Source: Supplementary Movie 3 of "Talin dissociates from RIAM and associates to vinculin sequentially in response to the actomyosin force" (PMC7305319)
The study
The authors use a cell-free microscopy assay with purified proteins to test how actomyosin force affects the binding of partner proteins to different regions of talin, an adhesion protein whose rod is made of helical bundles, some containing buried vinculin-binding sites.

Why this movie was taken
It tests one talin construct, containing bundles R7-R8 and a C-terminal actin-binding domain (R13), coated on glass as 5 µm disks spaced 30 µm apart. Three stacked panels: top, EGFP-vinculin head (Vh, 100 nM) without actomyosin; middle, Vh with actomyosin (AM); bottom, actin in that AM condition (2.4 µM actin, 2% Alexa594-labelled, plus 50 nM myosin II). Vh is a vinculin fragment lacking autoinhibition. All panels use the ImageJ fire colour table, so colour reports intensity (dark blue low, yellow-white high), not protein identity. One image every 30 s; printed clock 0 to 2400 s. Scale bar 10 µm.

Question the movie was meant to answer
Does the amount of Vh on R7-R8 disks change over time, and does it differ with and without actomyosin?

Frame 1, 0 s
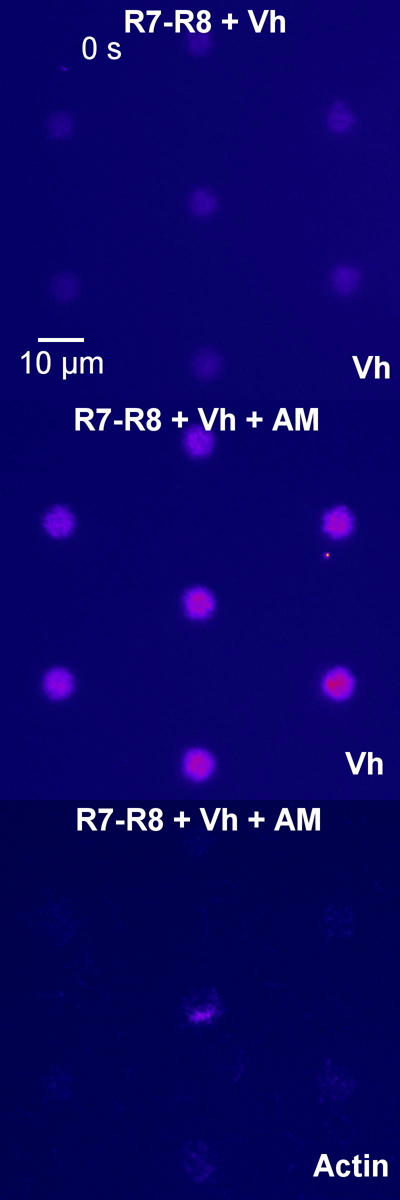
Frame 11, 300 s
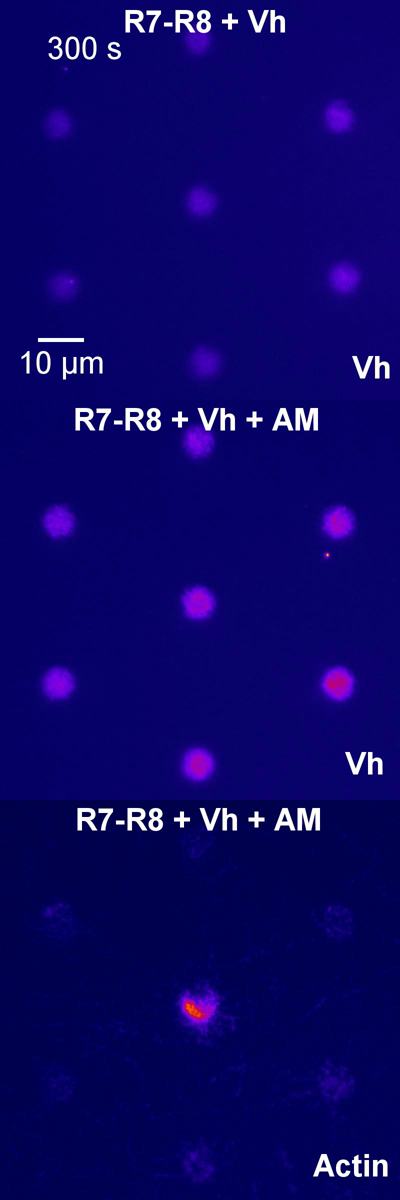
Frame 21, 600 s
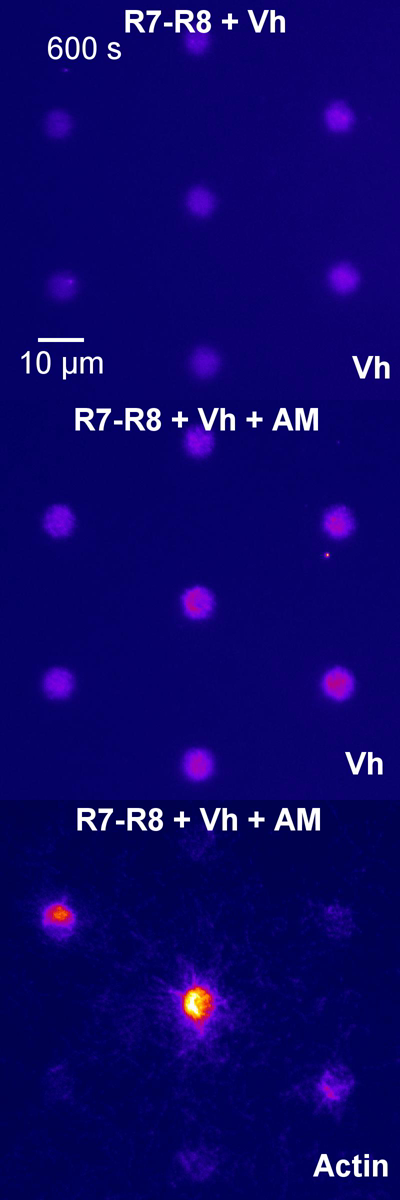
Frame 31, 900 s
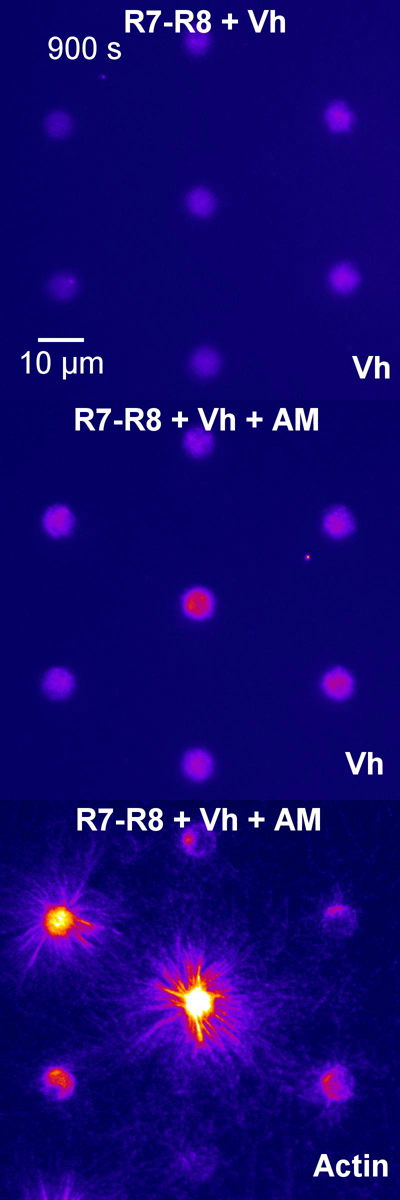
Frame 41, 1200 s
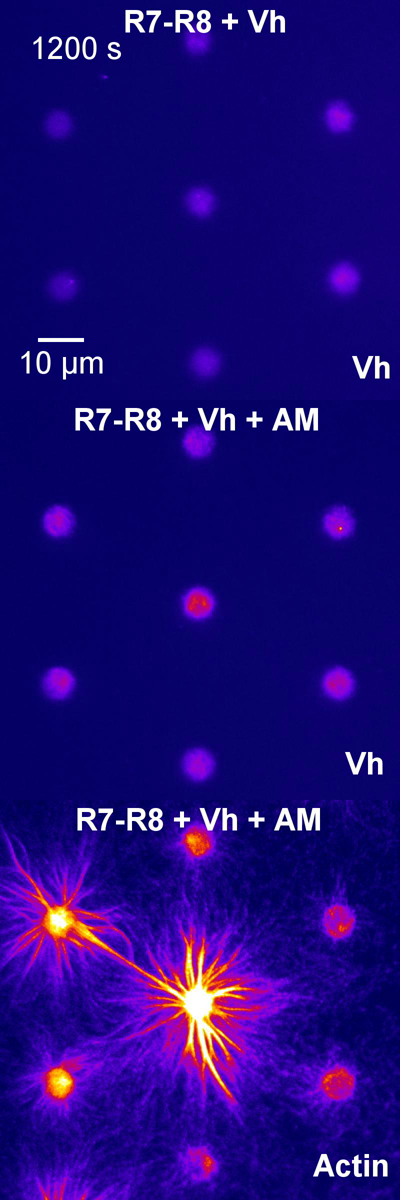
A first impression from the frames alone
A Vh-bright particle is moved across the glass and delivered onto a talin disk. Seen: the particle keeps one position just below the upper-right disk from 0 to about 600 s. By 750 s it sits several µm away, displaced toward the central aster, and it stays there to 900 s. By 960 s it has moved back toward the upper-right disk. From about 1140-1200 s it lies on that disk, where it remains visible to about 1440 s. None of the notes explains it. The hops coincide with the spread of actin from the central aster and then with actin capture on the upper-right disk. Inference: the particle, perhaps a Vh aggregate or Vh-bound talin shed from a disk, may be tethered to filaments and act as an accidental tracer of network flow, first toward one aster and then toward another. It also reaches the disk near the time that disk's Vh gain is said to begin, so it could inflate that measurement.

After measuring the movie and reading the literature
Stray fluorescent speck hops, probably not actin-driven
One bright speck really does jump twice across the glass and land on a talin spot, but specks also hop, and one touches a talin spot, in a control panel without actin or myosin, so it is most simply a loose clump that sticks and lets go rather than cargo pulled by the actin network.

The observation is real but is one particle in one movie. A compact EGFP-Vh-bright speck sits still beside the upper-right talin disk for 660 s, jumps 4 um within one 30 s interval, rests until 930 s, then jumps 7 um to the disk margin. It moves along the rim, lies on the disk from 1140 s, dims at 1500 s and is gone by 1560 s. The disks do not shift at either jump. That it is the same speck throughout is inferred; it loses signal on the way.

The cause cannot be tested directly here: there are no beads, no myosin inhibition and no faster frames. What can be tested is whether hopping needs actomyosin. Counting off-disk Vh specks that rest and then hop, hops occur in 1 of 5 panels without actomyosin (5 hops after 8 rests, all in the R11 movie) and 3 of 8 with it (7 after 14). These counts are small and not independent, but they show hopping without actomyosin. In that same R11 control panel a bright speck moves 1.75 then 8.9 um, touches a talin disk and leaves. The match is imperfect: the bright control speck was not seen to rest, and the resting ones are much dimmer and hop at most 3.5 um. No single control speck reproduces the full sequence.

Local actin does not point to bulk flow. The speck stays put while actin slowly thickens around it. At the second hop the actin texture correlates at zero shift (0.54), not at the speck's shift (-0.04), and planting that shift moved the correlation with it. The automatic peak search failed the planted test, and the first hop is undecided. Some results favour a pull: at four frames the actin at the speck ranks highest of 24 positions, by a few grey levels, and its late moves coincide with a cable attaching. With 2% labelling, an unseen filament remains possible, at about 15%.

The speck does not create the disk's Vh gain. Masking removes at most about 3.5 of 40 units; the rise from 38 to 51 survives masking, outlasts the speck, and occurs together with a rise on the lower-right disk, which has no such speck.

The most likely reading (inference, about 75%) is an adhesive fluorescent aggregate that sticks and releases. The paper does not mention it in the text searched; Fig. 2 averages it away, and Supplementary Figs 3 and 5 contain similar uncommented specks, one where actin is not anchored. Stick-and-escape motion and actomyosin cargo carrying are both already in print. Nothing general is left as new.

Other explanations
1. Pulled by a sparse or unseen filament (2% of actin labelled), about 15%. FOR: the first move comes at 690 s as the actin field spreads, roughly toward the central aster; its only two bright-particle hops of this size after a long rest are with actomyosin; late moves (frames 49-52) coincide with a thick cable attaching; actin at the particle ranks 1st of 24 equal-radius positions at frames 24, 25, 31, 32. AGAINST: rank falls to 3-4 at frames 26-30, the excess is only a few grey levels and at frame 25 was there already in frame 24; direction reverses; no linking filament is seen; other specks hop without actin. 2. Bulk network flow with a passive tracer, about 3%. AGAINST: long stillness and the second-hop texture comparison. Caveat: the correlation peak search missed both planted shifts and the first hop is undecided (0.29 at zero against -0.03; planted 0.29 against 0.26). 3. Different particles at each site, about 6%: one at a time argues against; 30 s sampling and the loss of signal argue for. 4. Stage jump, splice or display artefact, under 1%. Separate claim, that it inflates the disk's Vh gain: rejected for 1 of 1 disk. Masking removes at most about 3.5 of 40 units; the masked disk still rises from 38 to 51 in frames 46-54 and reaches 52.5 after the speck has gone, and the particle-free lower-right disk rises from 44 to 53 over the same frames.

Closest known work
Nearest opened: PMC13235647 (passages), PEG-coated gold nanorods intermittently trapped on and escaping from a solid-liquid interface. Same: stick, escape, re-stick motion without motors. Differs: inorganic rods, silicon nitride, electron microscopy, shorter times. PMC3578877 (passages): quantum dots and liposomes carried by myosin-driven filaments. Same: actomyosin can carry small cargo. Differs: deliberate attachment and um/s gliding. PMC13752342 (passages): talin R11 forms higher-order species; differs because R7-R8 is used here and the speck's content is unknown. PMC5788506 and PMC7173961 were seen only as search results. Left as new: nothing general; only this one uncommented speck.

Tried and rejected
Stage drift: zero shift. Actin carried on the particle: contrast mostly -1 to +1, maximum 2.2 grey levels at frame 24, 1.5-1.6 at frames 31-32. Network flow by correlation: unreliable peak search, only the second hop is informative. Disk inflation: masking. My earlier statement that no other actomyosin panel shows a comparable hop was too strong and is withdrawn: a check finds 3 small hops (1.1-2.2 um) in Movie 2 with actomyosin and 3 faint near-threshold ones (1.1, 2.8, 5.1 um) in Movie 9 with RIAM, not checked by eye. The search excludes disks, so our second hop is not in its count. It also gave 7 near-threshold hits in Movie 7's RIAM panel, set aside as another fluorophore. A growing bright spot at a disk edge in Movie 9 + RIAM (frames 61-112) is not a delivered particle as far as can be seen.

